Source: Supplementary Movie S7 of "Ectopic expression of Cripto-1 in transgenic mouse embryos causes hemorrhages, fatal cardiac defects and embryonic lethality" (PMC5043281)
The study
The authors made mice (RCLG) in which Cre recombinase removes a floxed red fluorescent protein (mRFP) and stop cassette, switching on human Cripto-1 together with firefly luciferase. They ask how Cripto-1 expression affects embryonic development, including that of the heart.

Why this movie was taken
It belongs to the experiments in which Cripto-1 is switched on later, using the tamoxifen-inducible hUb-CreERT2 line. Pregnant females received one intraperitoneal tamoxifen injection at 8.5 days postcoitum. Hearts were taken from the embryos at E14.5 and filmed in vitro by time-lapse video microscopy (Nikon AZ-100; the supplement calls it DIC). Two whole hearts lie side by side in one field: control (RCLG) on the left, RCLG/hUb-CreERT2 on the right. No fluorescent marker is described for this movie; the colours appear to be those of the tissue itself. No frame interval, clock or scale bar is given, and the frames carry no labels.

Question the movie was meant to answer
What movement, if any, does each isolated heart show during the recording, and how do the two compare?

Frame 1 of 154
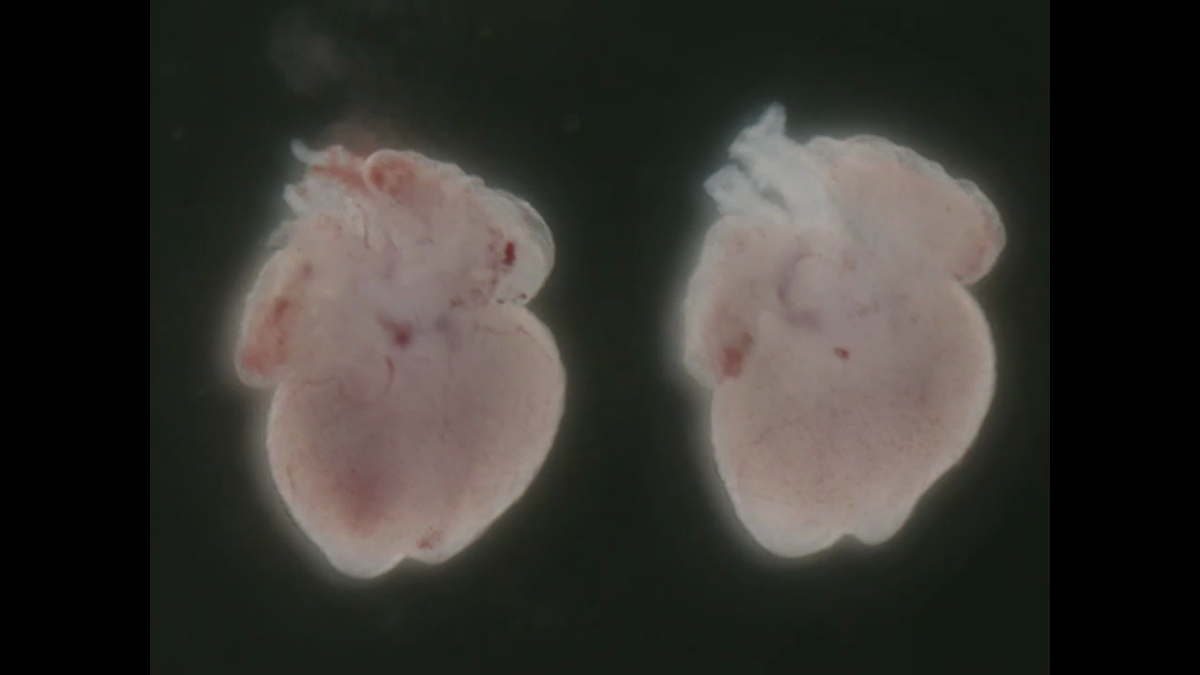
These are two isolated E14.5 mouse hearts, an age at which the heart normally has four chambers and a divided outflow tract. Each shows paired atrial appendages flanking the great-vessel stumps, above two ventricles whose tips meet at a notched apex, so the late Cripto-1 induction has not prevented gross chamber formation. An embryonic heart needs no nerves to beat: in other work, sinoatrial pacemaker cells depolarise spontaneously, gap junctions carry the impulse through the atria, conduction slows at the atrioventricular junction, and the ventricles then contract as calcium release drives their sarcomeres. Movement here therefore tests pacemaking, conduction and contractility within the organ itself.

Cripto-1, a membrane-anchored Nodal co-receptor, normally acts early in heart formation and is later restricted mainly to the outflow tract. Tamoxifen at 8.5 days should have prolonged and broadened its expression, though no reporter shows that here.

The control retains more haemoglobin-rich blood in its atria and ventricular wall, with fine surface vessels and a faint haze, probably leaking blood, near the cut vessels. The Cripto-1 heart looks paler, with little blood beyond one appendage and a central spot; poorer filling, anaemia or drainage during dissection could explain this. A single frame cannot tell whether either heart is beating.

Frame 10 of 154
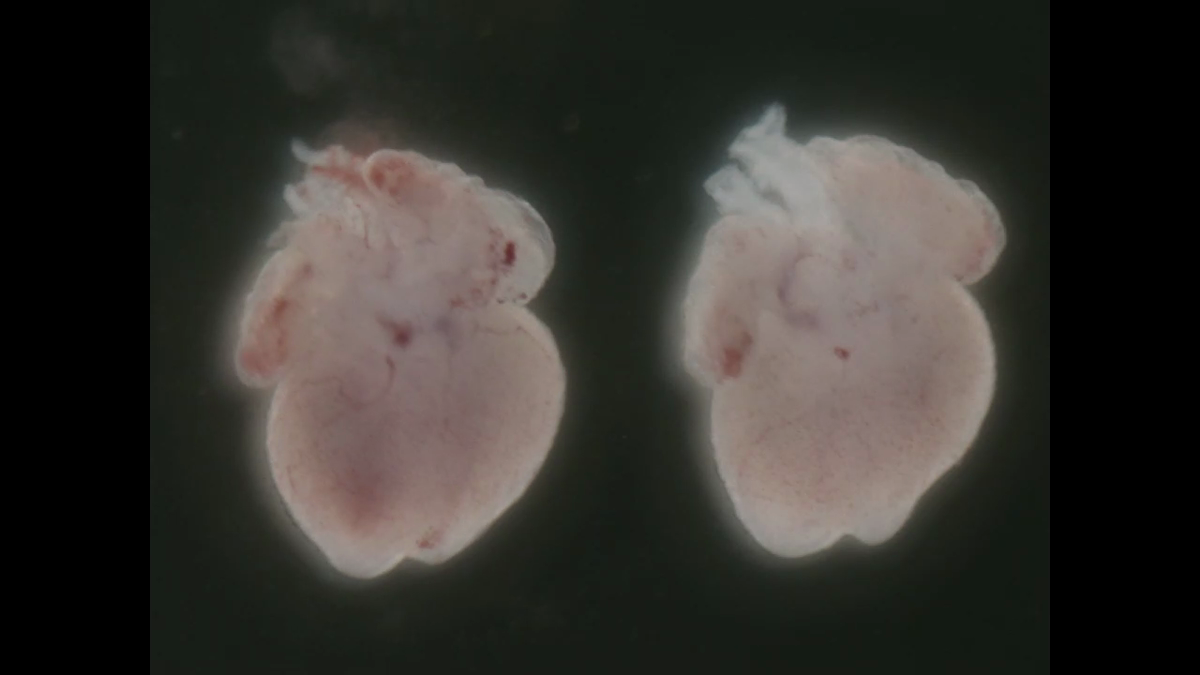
The control heart gives one brief, whole-organ twitch, most likely a spontaneous beat, while the Cripto-1 heart shows no detectable movement. After a quiet start, the control's tissue shifts abruptly: the blood-marked appendage draws inward, the central blood spot is carried with it, and the ventricular apex swings the opposite way so its notch softens. Surface vessels blur while the tissue is displaced, probably because it moves quickly within a single frame, though some tilt out of the focal plane could add to it. Within a few frames everything returns almost to its starting position, as expected when calcium is cleared from the myocytes and the wall relaxes elastically.

The neighbouring heart stays sharp and still in the same field, which argues against a bump or refocusing. The control therefore probably retains working excitation and contraction. Atrial-to-ventricular order is not resolved, and one beat gives no rhythm.

The Cripto-1 heart's stillness could reflect failed pacemaking, conduction or contraction, dissection damage, or simply a long pause between beats.

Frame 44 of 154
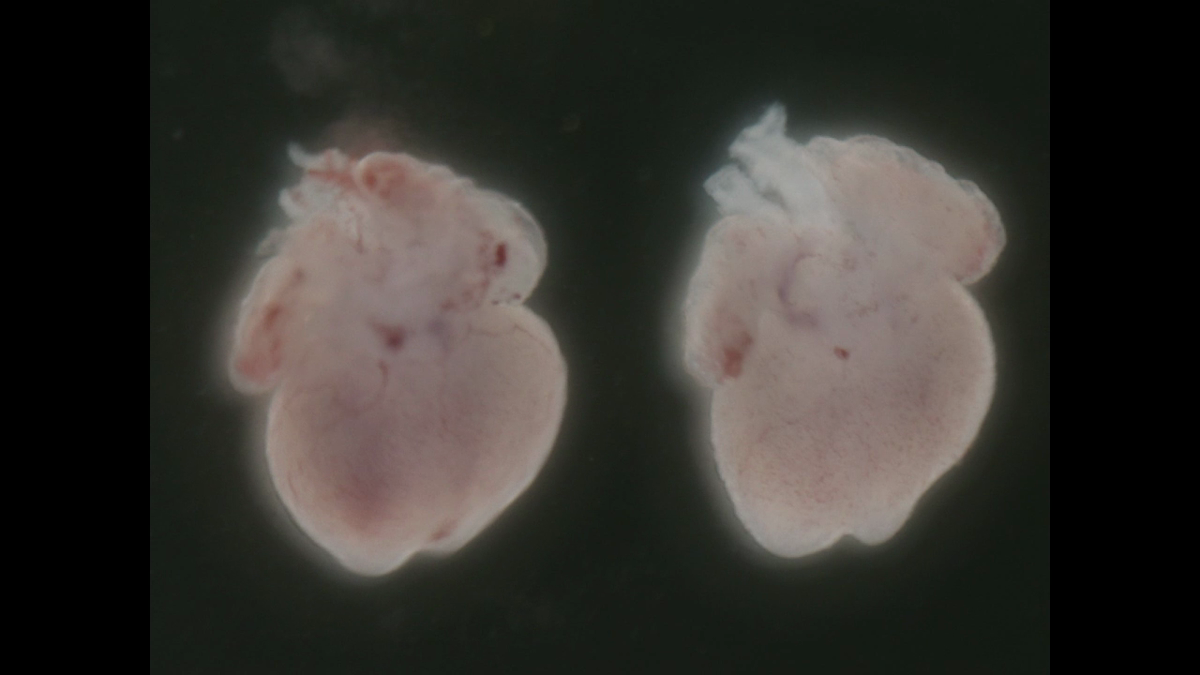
The control heart beats four more times across this interval, so its first twitch belongs to a sustained rhythm: the tissue re-excites spontaneously, most likely from its own pacemaker cells. Contractions peak at frames 14, 23, 33 and 44, and the heart is still displaced now. If frames are evenly spaced, the beats are 9 to 11 frames apart, each a brief twitch followed by a longer rest. This fits a slow drift of pacemaker cells to threshold, followed by rapid spread of excitation through coupled myocytes.

At each beat the atrial base and central blood spot swing one way while the ventricular apex swings the other, nearly flattening its notch, and the ventricles turn by about 4 degrees. Ventricular shortening probably rocks or twists the unanchored organ. Because the opposite appendage swings outward, the inward movement of the blood-marked one need not be atrial contraction. Base and apex begin to move in the same frame, so atrioventricular order remains unresolved.

The Cripto-1 heart stays still through all four control cycles. The shared bath makes general cold or poor medium a less likely sole cause, and a merely similar but offset rhythm is already unlikely, but dissection injury or a much longer pause remains possible.

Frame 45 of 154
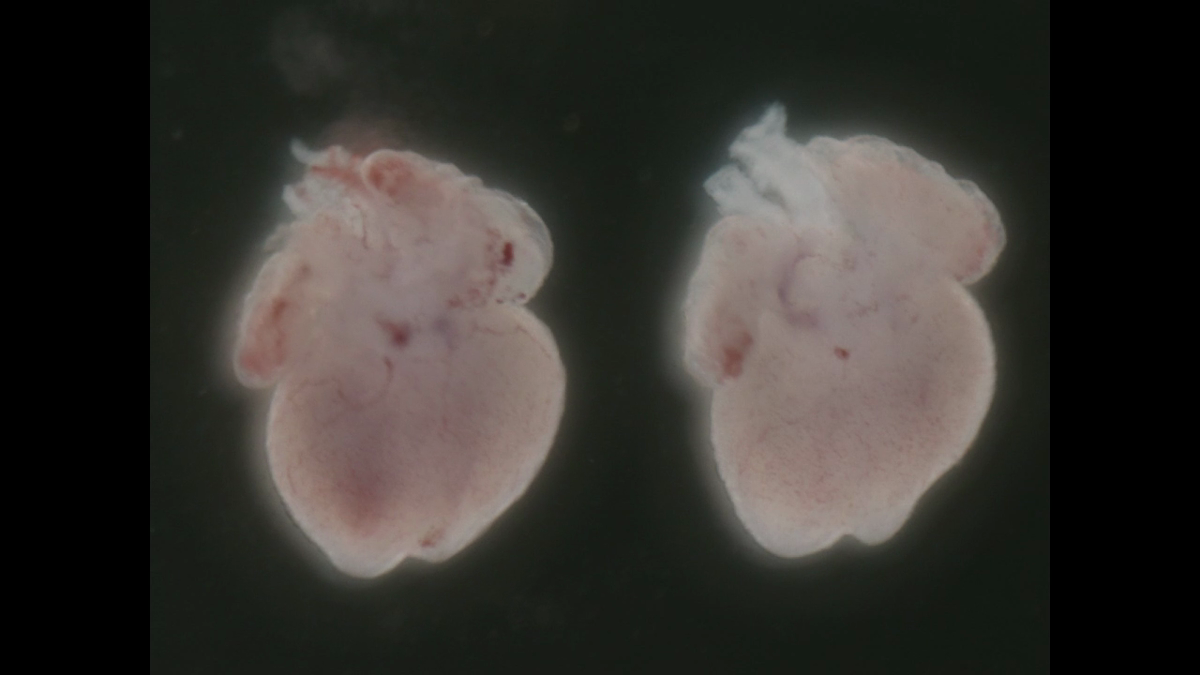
The control heart is relaxing: within this single frame step its atrial base and ventricular apex swing back about three quarters of the way in opposite directions, reversing the rocking of the beat. The blood-marked appendage moves outward again, the central blood spot travels with it, and the apical notch reopens. Surface vessels sharpen as the tissue slows. Recoil this fast, relative to the rest between beats, suggests that its myocytes are clearing calcium well. In embryonic mouse myocytes generally, SERCA pumps and sodium–calcium exchange share that task, after which cross-bridges detach and titin and the matrix help restore the wall's shape.

The recoil also undoes a small real shape change. At the peak of this beat the ventricles were about 3% shorter from base to apex than at rest, and their outline about 3% smaller in area, with little change in width. That is modest and says nothing direct about ejection or stroke volume. The atria and ventricles return together, leaving their relaxation order unresolved.

The Cripto-1 heart again keeps its position and surface detail, with no visible contraction or recoil accompanying its neighbour's.

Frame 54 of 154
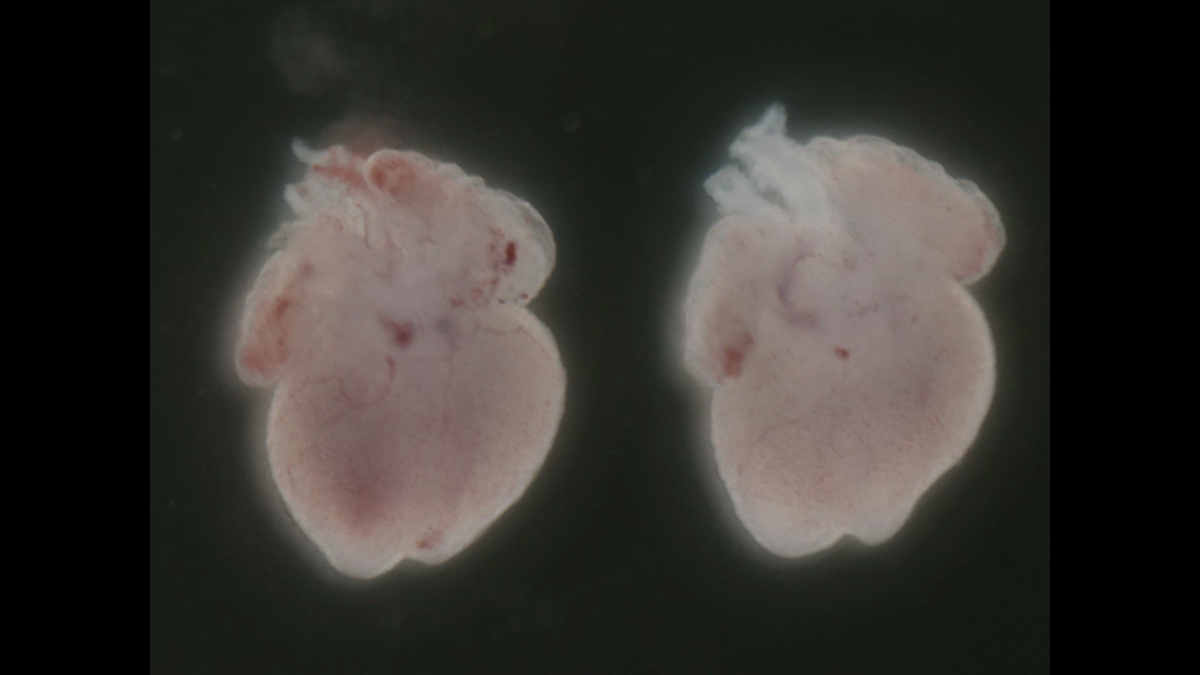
The control heart finishes relaxing and then rests in diastole, with no new beat. Its recoil had not quite ended at the last note: the blood-marked appendage creeps slightly further outward while the apex edges the opposite way, mostly early in the interval, and the fine ventricular vessels grow a little sharper as the wall settles. A fast recoil followed by a small, slow tail probably reflects myocytes shedding their last calcium-bound cross-bridges, plus viscous settling of the wall and of an unanchored organ in its bath; the movie cannot separate these.

The quiet that follows fits pacemaker cells drifting slowly back toward threshold. Diastole again takes up most of the cycle and contraction only a small part. If frames are evenly spaced, the time since the last beat is now about as long as the earlier delays, so the next one is due; the unknown frame interval still prevents a rate.

The Cripto-1 heart still shows no displacement, so its stillness persists without yet revealing which step is at fault.

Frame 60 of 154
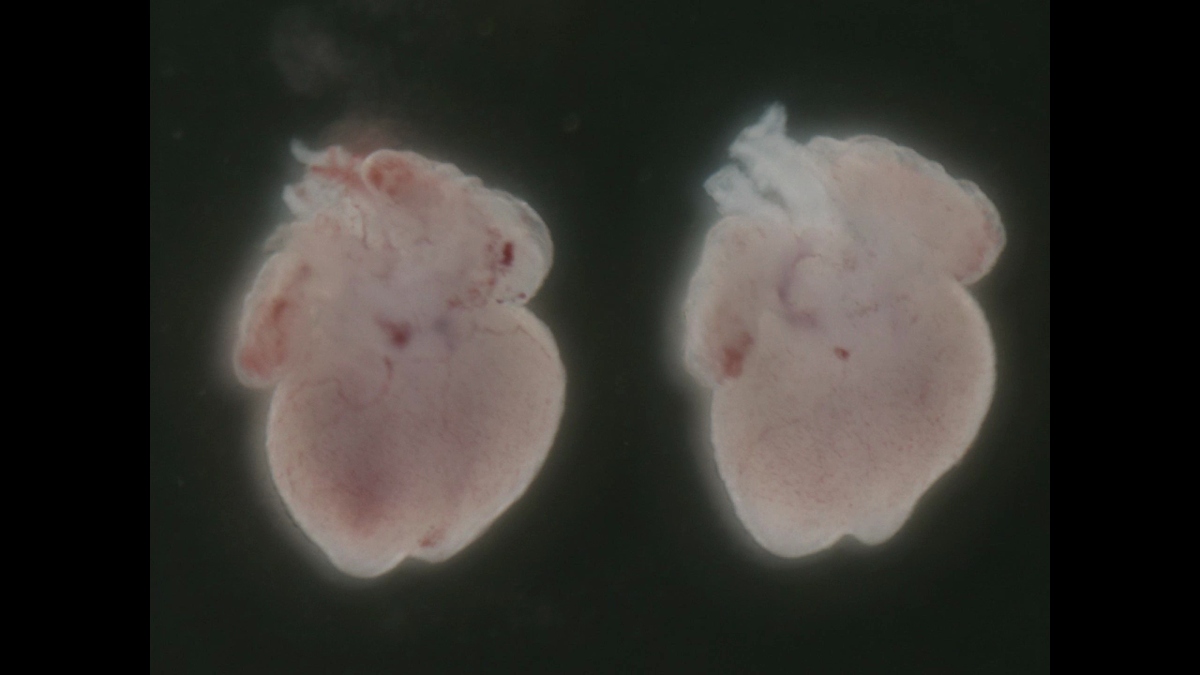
The control heart beats a sixth time, and by the end of this interval it has mostly relaxed. After a quiet diastole, its surface vessels and appendage blood mark suddenly blur as the tissue is caught in mid-swing. In the next frame the atrial base and central blood spot are swung fully inward while the ventricular apex has moved the opposite way. The tissue then recoils most of the way, leaving the blood-marked appendage slightly short of its resting position.

Repetition of the same rocking pattern suggests that excitation follows a similar route through the coupled myocytes each time. If frames are evenly spaced, this beat came about 15 frames after the last, against 9 to 11 for earlier ones, yet its size is ordinary. The delay therefore probably arose upstream of the ventricular muscle, in slower pacemaker drift or an impulse that failed to leave the node; frames dropped from the recording could mimic it. The onset is too fast to separate atria from ventricles.

The Cripto-1 heart remains still through its neighbour's sixth beat.

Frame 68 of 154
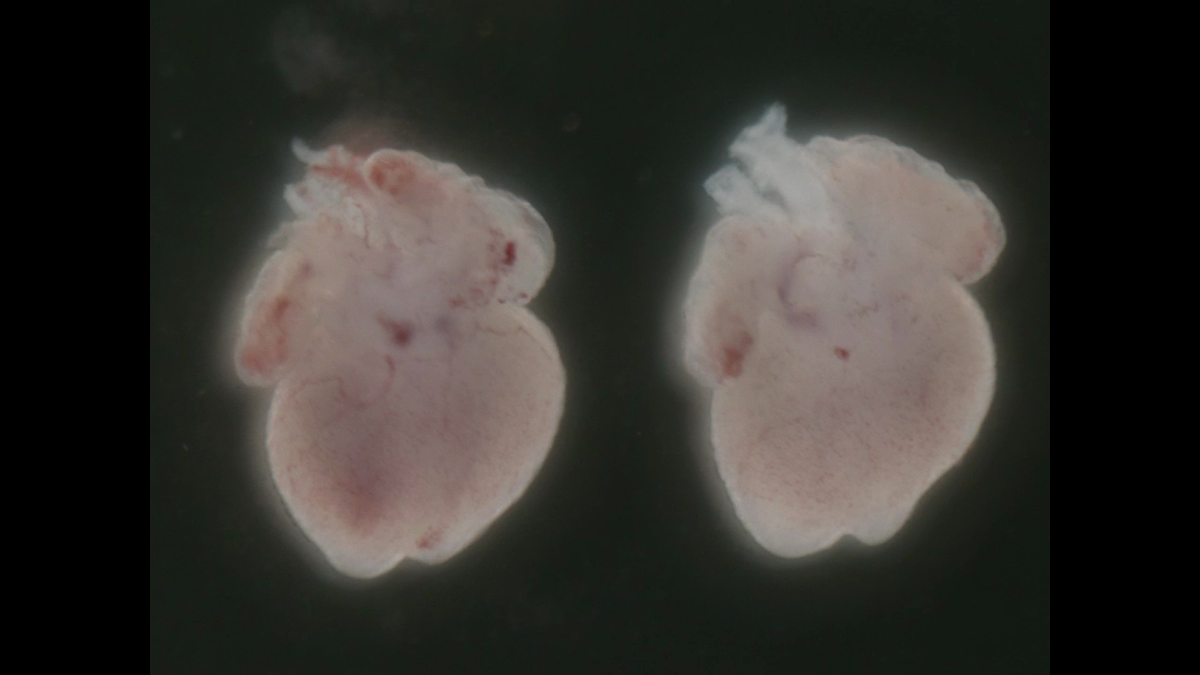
The control heart completes the relaxation of its sixth beat, rests in diastole, and probably begins a new contraction in the last frame. Its blood-marked appendage and central blood spot creep the last small distance outward, mostly at the start of the interval, and the fine vessels over the upper ventricle then stay crisp. Earlier beats ended with the same slow tail, so this is a repeatable part of the control's cycle. It still fits either the last cross-bridges detaching or passive viscous settling of the organ.

The atrial base returns to essentially its earlier resting position, so successive beats have left no visible residual contracture. That suggests the myocytes are still lowering their calcium well enough between beats, although calcium itself is not measured here. At the very end the appendage mark and vessels soften slightly and the base edges inward by less than a tenth of a full swing, as expected if excitation has just reached the muscle.

The Cripto-1 heart shows no movement in its appendages, ventricles or apex, and does not soften with its neighbour in the last frame.

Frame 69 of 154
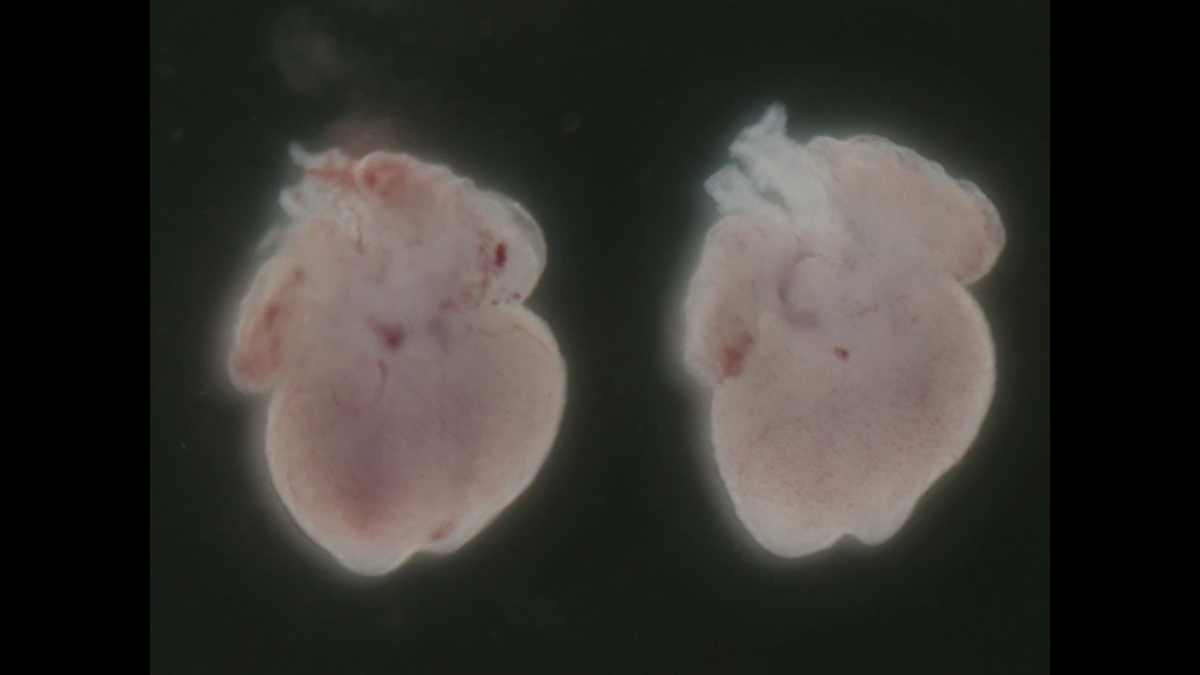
The control heart contracts a seventh time, and this frame catches it near full displacement one step after the first hint of movement. The atrial base, with both appendages and the central blood spot, swings toward the blood-filled appendage on the far side, while the apex swings the other way and its notch flattens. The atrial landmarks keep their spacing to within about 1%, so the atria seem to be carried along. The ventricles, in contrast, shorten by about 3 to 4% from base to apex as they turn by about 4 degrees. A tilt of the whole organ would also have foreshortened the distance from the vessel stumps to the central spot, which does not shrink, so much of this is probably real ventricular shortening.

If frames are evenly spaced, the delay is back to about 10 frames after the single long one, so that pause was probably a passing lapse in pacemaker firing or in exit of the impulse from the node.

The Cripto-1 heart again stays still, without even a local appendage twitch, so neither atrial nor ventricular activity is evident.

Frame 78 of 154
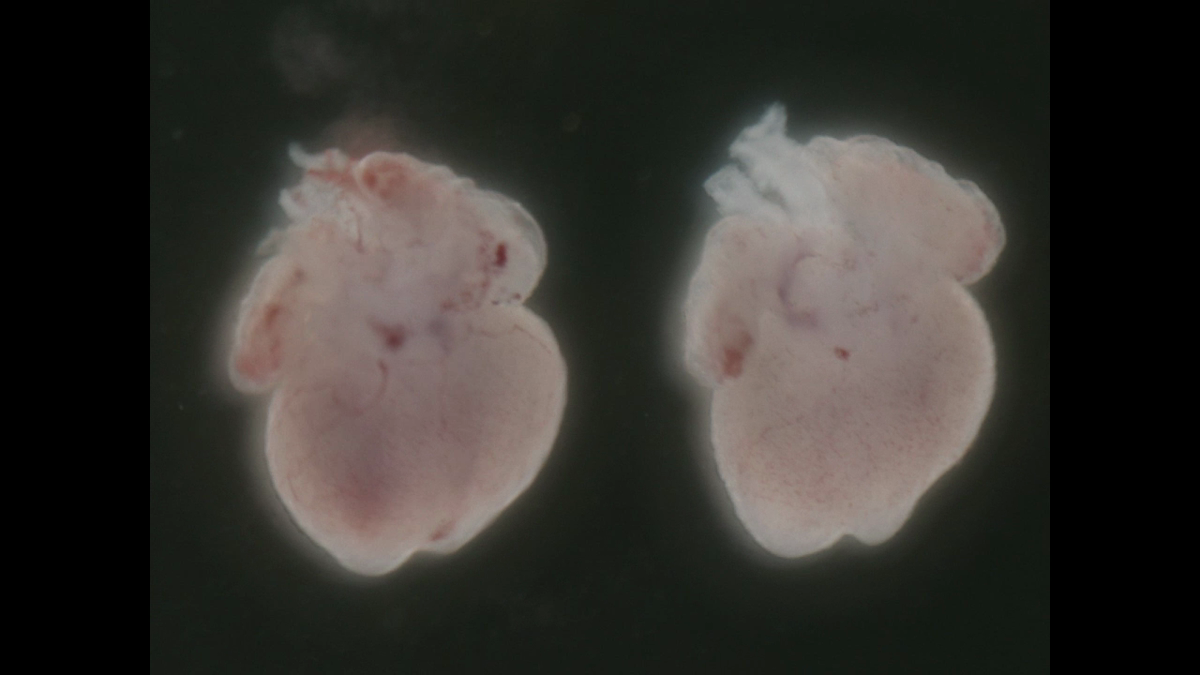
The control heart completes a whole cycle: it relaxes from its seventh beat, rests briefly, then contracts an eighth time and is still displaced now. Its appendages and central blood spot recoil within the first couple of frames, then hold a stable diastolic position. One frame before the full swing, the surface vessels and appendage blood mark blur and the base has already moved part of the way, so the contraction is caught in its rising phase. Base and apex are both under way by then, leaving the atrial and ventricular order unresolved.

The atrial base lands close to where it did in the previous beat, suggesting that a similar activation pattern and amount of shortening recur in the unanchored organ. If frames are evenly spaced, the delay is about 9 frames, within the range of the first beats, so the control keeps a moderately regular rhythm that one long pause has interrupted.

The Cripto-1 heart remains still and in focus throughout, with no independent movement of its atria or ventricles.

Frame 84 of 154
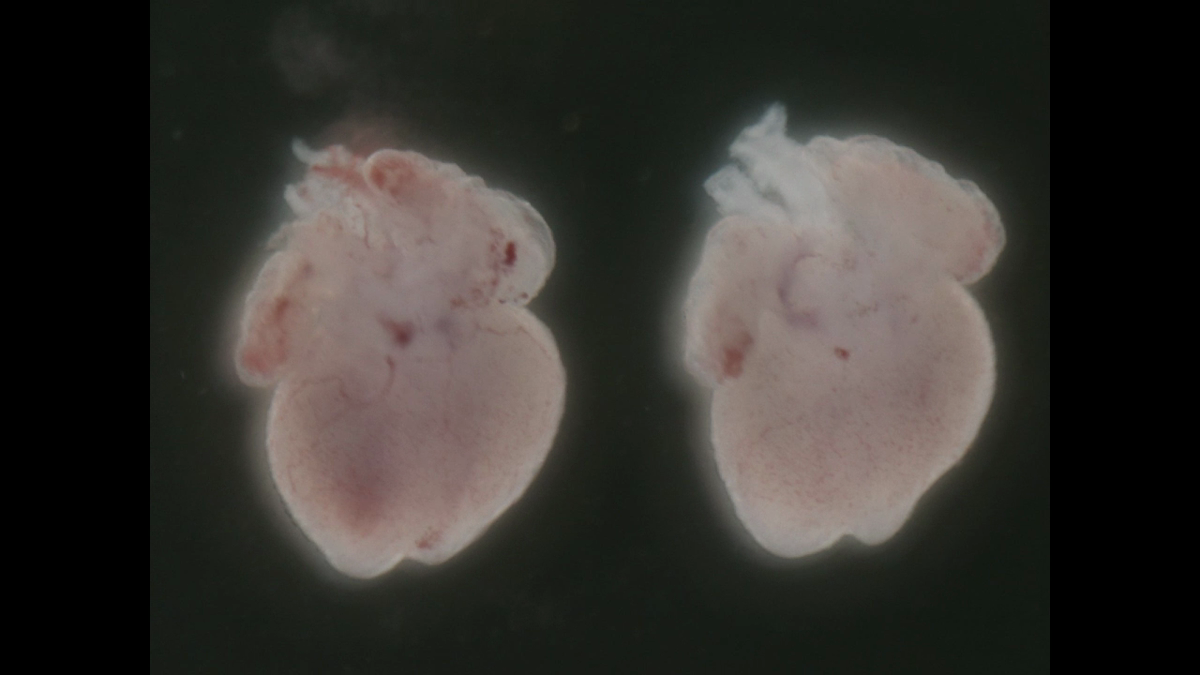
The control heart relaxes from its eighth beat and returns to diastole without starting a ninth. Most of the recoil happens in the first frame step, as both appendages and the central blood spot swing outward and the apex swings the opposite way. A small remainder follows in the next step or two, and then the tissue holds steady. The same fast-then-slow return followed earlier beats, so myocyte relaxation is not visibly slowing with repeated activity.

The central and apical blood spots move apart by about 4% as the beat ends, while the spacing between the atrial landmarks barely changes. This reverses the approach seen during contraction and supports real base-to-apex ventricular shortening and re-lengthening, although some tilt could still contribute. Atrial contraction remains unproven.

The Cripto-1 heart shows no movement in its appendages, ventricles or apex.

